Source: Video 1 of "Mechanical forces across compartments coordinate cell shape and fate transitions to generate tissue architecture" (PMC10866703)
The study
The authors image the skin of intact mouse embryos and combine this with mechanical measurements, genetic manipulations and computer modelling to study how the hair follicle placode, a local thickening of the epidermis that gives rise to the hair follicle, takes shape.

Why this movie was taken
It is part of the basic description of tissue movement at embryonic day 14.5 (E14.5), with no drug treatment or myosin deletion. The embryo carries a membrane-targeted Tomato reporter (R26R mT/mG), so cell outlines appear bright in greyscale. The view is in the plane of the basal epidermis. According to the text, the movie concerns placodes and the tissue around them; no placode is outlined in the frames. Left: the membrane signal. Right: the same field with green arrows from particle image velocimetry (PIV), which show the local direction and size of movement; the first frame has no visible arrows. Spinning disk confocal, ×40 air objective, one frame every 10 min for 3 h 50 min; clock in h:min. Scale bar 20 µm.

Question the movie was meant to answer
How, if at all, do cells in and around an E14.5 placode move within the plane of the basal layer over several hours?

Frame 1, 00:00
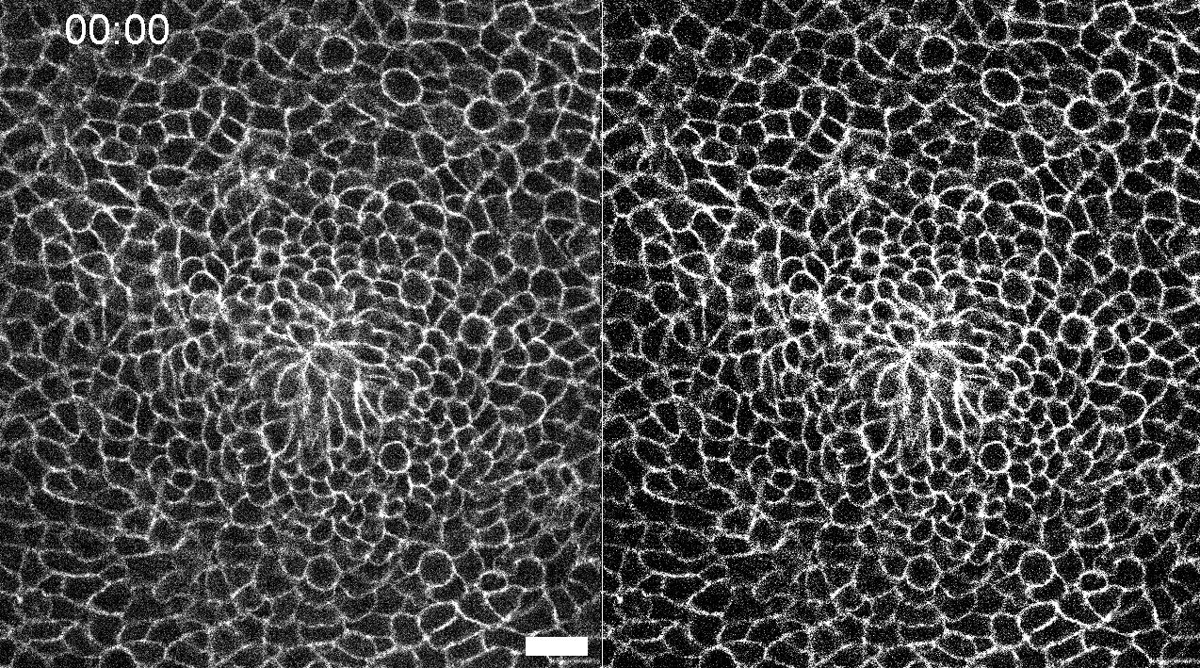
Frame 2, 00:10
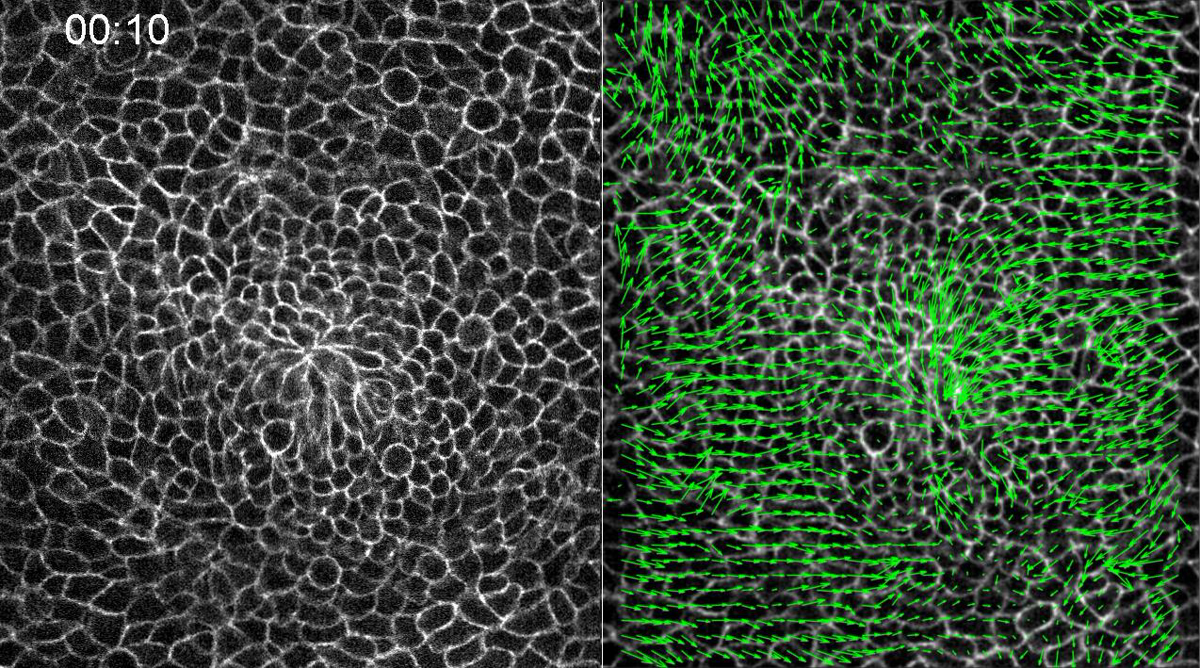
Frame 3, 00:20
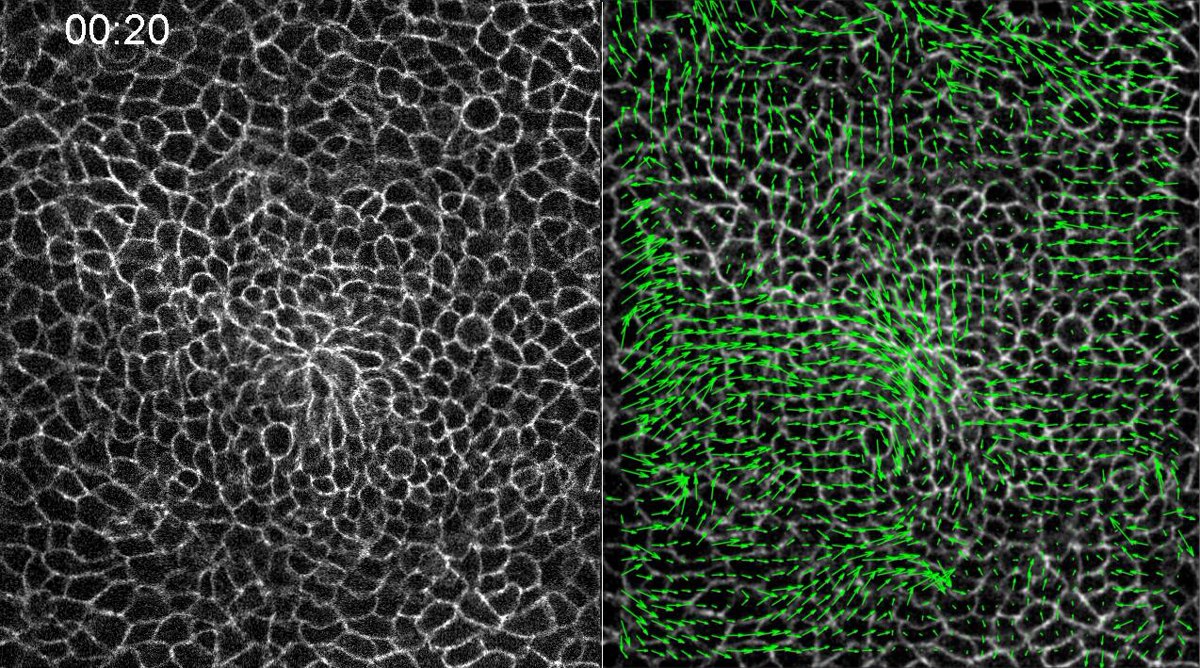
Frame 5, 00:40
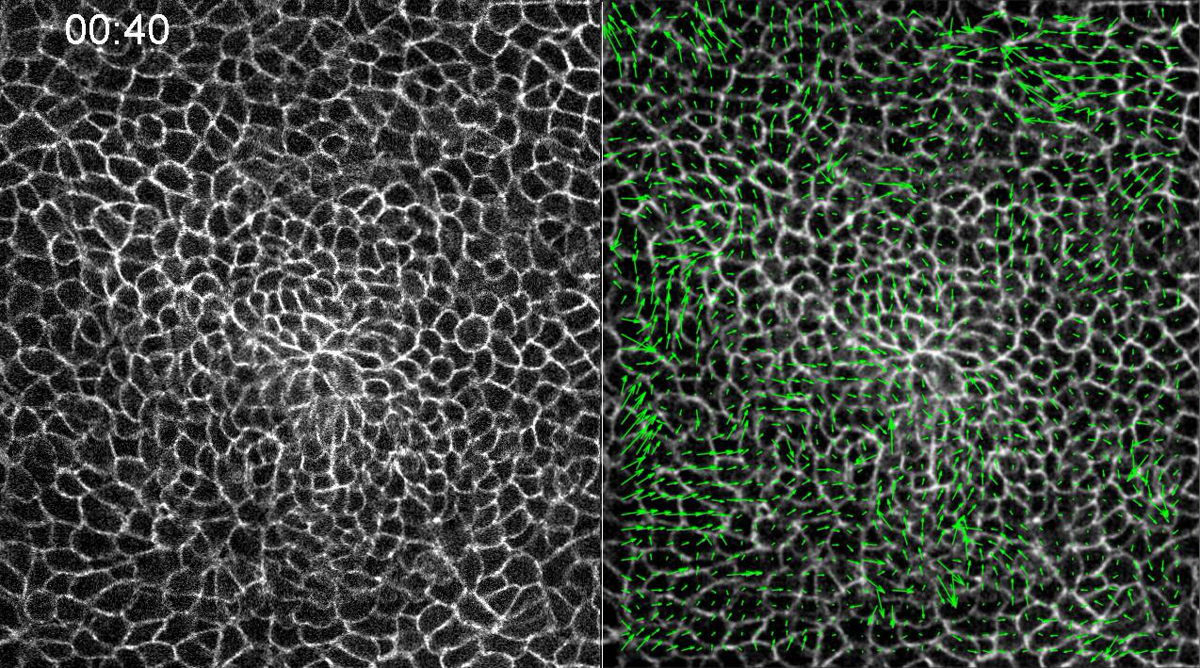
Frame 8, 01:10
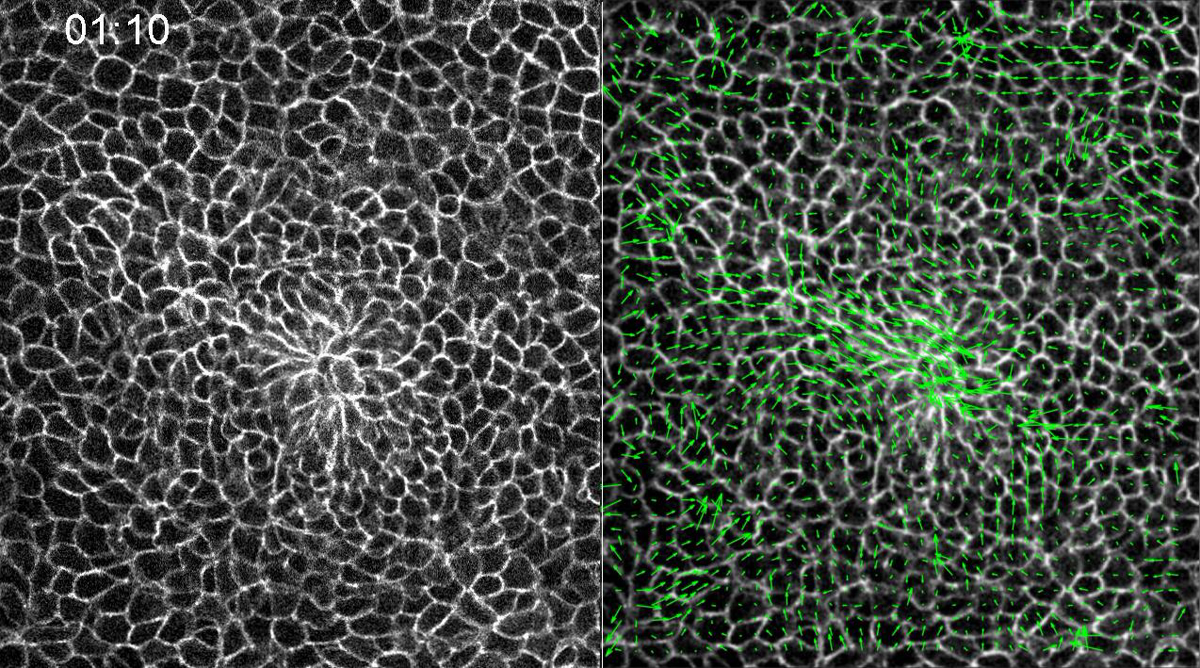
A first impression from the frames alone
Placode region loses in-plane area without visible neighbour exchange. Seen: membrane matching gives about 16% area loss by 02:00 and 14% by 03:50 within a radius of about 33 µm, but only about 5% within 75 µm. No clear neighbour exchange was seen, though not every cell was followed. Established: tissue that converges without extending in the plane must become thicker, bend, lose cells or be compressed. Inference: cells may narrow and heighten, or tilt, as a connected sheet rather than intercalate. This would make early shaping mainly a change in cell shape. A drifting optical section through leaning cells is the main alternative.

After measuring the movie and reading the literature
Early placode shrinkage: real, brief, possibly optical
In one movie of one budding hair follicle, the patch of skin appears to shrink by about 15% within the first one to two hours and then stays steady with about the same number of cells, but a single flat optical slice cannot tell whether cells became narrower and taller or the slice simply cut leaning cells at a different place.

Two limits come first. Cell height and basal area cannot be measured from this single-section movie, so the mechanism is untested. And the net loss appeared in neither of the two other top-view movies measured (E14.5 1.03 and 0.96, with focus jumps; E15.5 1.08 and 1.06).

In this one placode the first reader's numbers hold. The patch within 33 µm of the focus keeps 84% of its area at 02:00 and 86% at 03:50; the 75 µm patch keeps 93-94%. Backward tracking agrees, as does a second tracker (0.82-0.84; four controls ending at 0.94-0.99), and known synthetic contractions were recovered.

The timing is the useful addition. Ten per cent is lost in 30 minutes and nearly all by 1-2 hours. The innermost 17 µm falls to 72% and partly reopens. Cells followed from 02:00 onward (60 of 74) do not shrink (1.02). This is one early pulse.

By automatic segmentation the patch has 66.6 cells at first and 66.8 at the end; mean outline area falls 15%. The 38 of 67 cells followed throughout have a median ratio of 0.88, against 0.98 outside. At 40-70 minutes, however, the count dips to 61.6 and outlines fall only 5%, so the account is not clean. Among followed neighbours 2 of 49 contacts were lost but 11 gained, none checked by eye; exchange is not excluded. Swaps alone would not change the area of a followed patch anyway (reasoning).

Did cells narrow? A shift in how the section cuts leaning cells is plausible: streaks are oblique from the start, early loss is greater where the cut looks oblique (rho -0.60), the series was partly registered by hand, and the paper's mean divergence starts negative at both stages, suggesting settling when imaging begins (inference). Against it: that correlation fades, the most oblique sector contracts little, overall obliqueness barely changes, and radial elongation is unchanged in the first hour.

The source paper already gives narrower, taller E14.5 cells at constant volume (Fig. 1) and centripetal fluctuations (Fig. 2); a referee saw a single contraction in the earlier movies. Only the cumulative area curve and coarse cell balance for one placode remain new. I commit to a real apparent contraction, with section geometry or settling slightly more likely (about 45%) than true narrowing (about 35%).

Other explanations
(1) True narrowing and heightening as a connected sheet, about 35%. For: end cell count unchanged, followed cells smaller (38 of 67, median 0.88), few contacts lost (2 of 49); fixed E14.5 tissue is narrower and taller at constant volume (Fig. 1d,f,g). Against: no net loss in Video 7; loss stops after 2 h; 11 contacts gained; mid-movie count fell; no heights here.
(2) Active transient contraction, the paper's centripetal fluctuations, about 15%; overlaps with 1. For: partial central recovery, E15.5 fluctuation without net loss. Against: the 33 µm disk barely recovers.
(3) Cell loss or exit from the plane explaining net area, about 5%. For: count 61.6 at frames 5-8. Against: 66.8 at the end.
(4) Tracking error: rejected.
(5) Intercalation as cause of area loss: swaps alone leave the area of a followed patch the same (reasoning), so lack of swaps does not identify the cause. Intercalation occurring alongside is not excluded.

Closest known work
Nearest: PMC10866703 (source, opened): same narrowing-and-heightening mechanism from fixed and 3D data and same PIV flows. Left as new: only the cumulative area curve and coarse cell balance for one placode. PMC7217937 (opened, keyword passages): salivary and molar placode cells lean outward and telescope vertically; different organs, but shows that placode cells can lean. PMC12768271 (opened, keyword passages): says neighbour exchange and counter-rotational rearrangement polarise hair placodes, citing Cetera 2018; differs in question and no area tracking seen. PMC4784948 (not opened, search abstract): suprabasal intercalation contracts the canopy over placodes; different layer. Cetera 2018 (PMC6065250) was not available, so neighbour exchange in live hair placodes could not be compared directly.

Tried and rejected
Not possible: cell height or basal area (no z-stack). Not done: hand-checking each candidate neighbour swap (2 lost, 11 gained), and a count of divisions in the patch. Rejected: tracker bias; global drift or scaling (whole-field shifts at most 0.3 px; controls). Display change: mean brightness falls then rises (76 to 61 to 87) and bright membranes reach the display limit; tracking uses locally normalised images, but the obliqueness measure and segmentation may be affected. Simple radial untilting as sole cause: timing does not fit. Cell-by-cell split at intermediate times: too noisy. A check failed (syntax error).

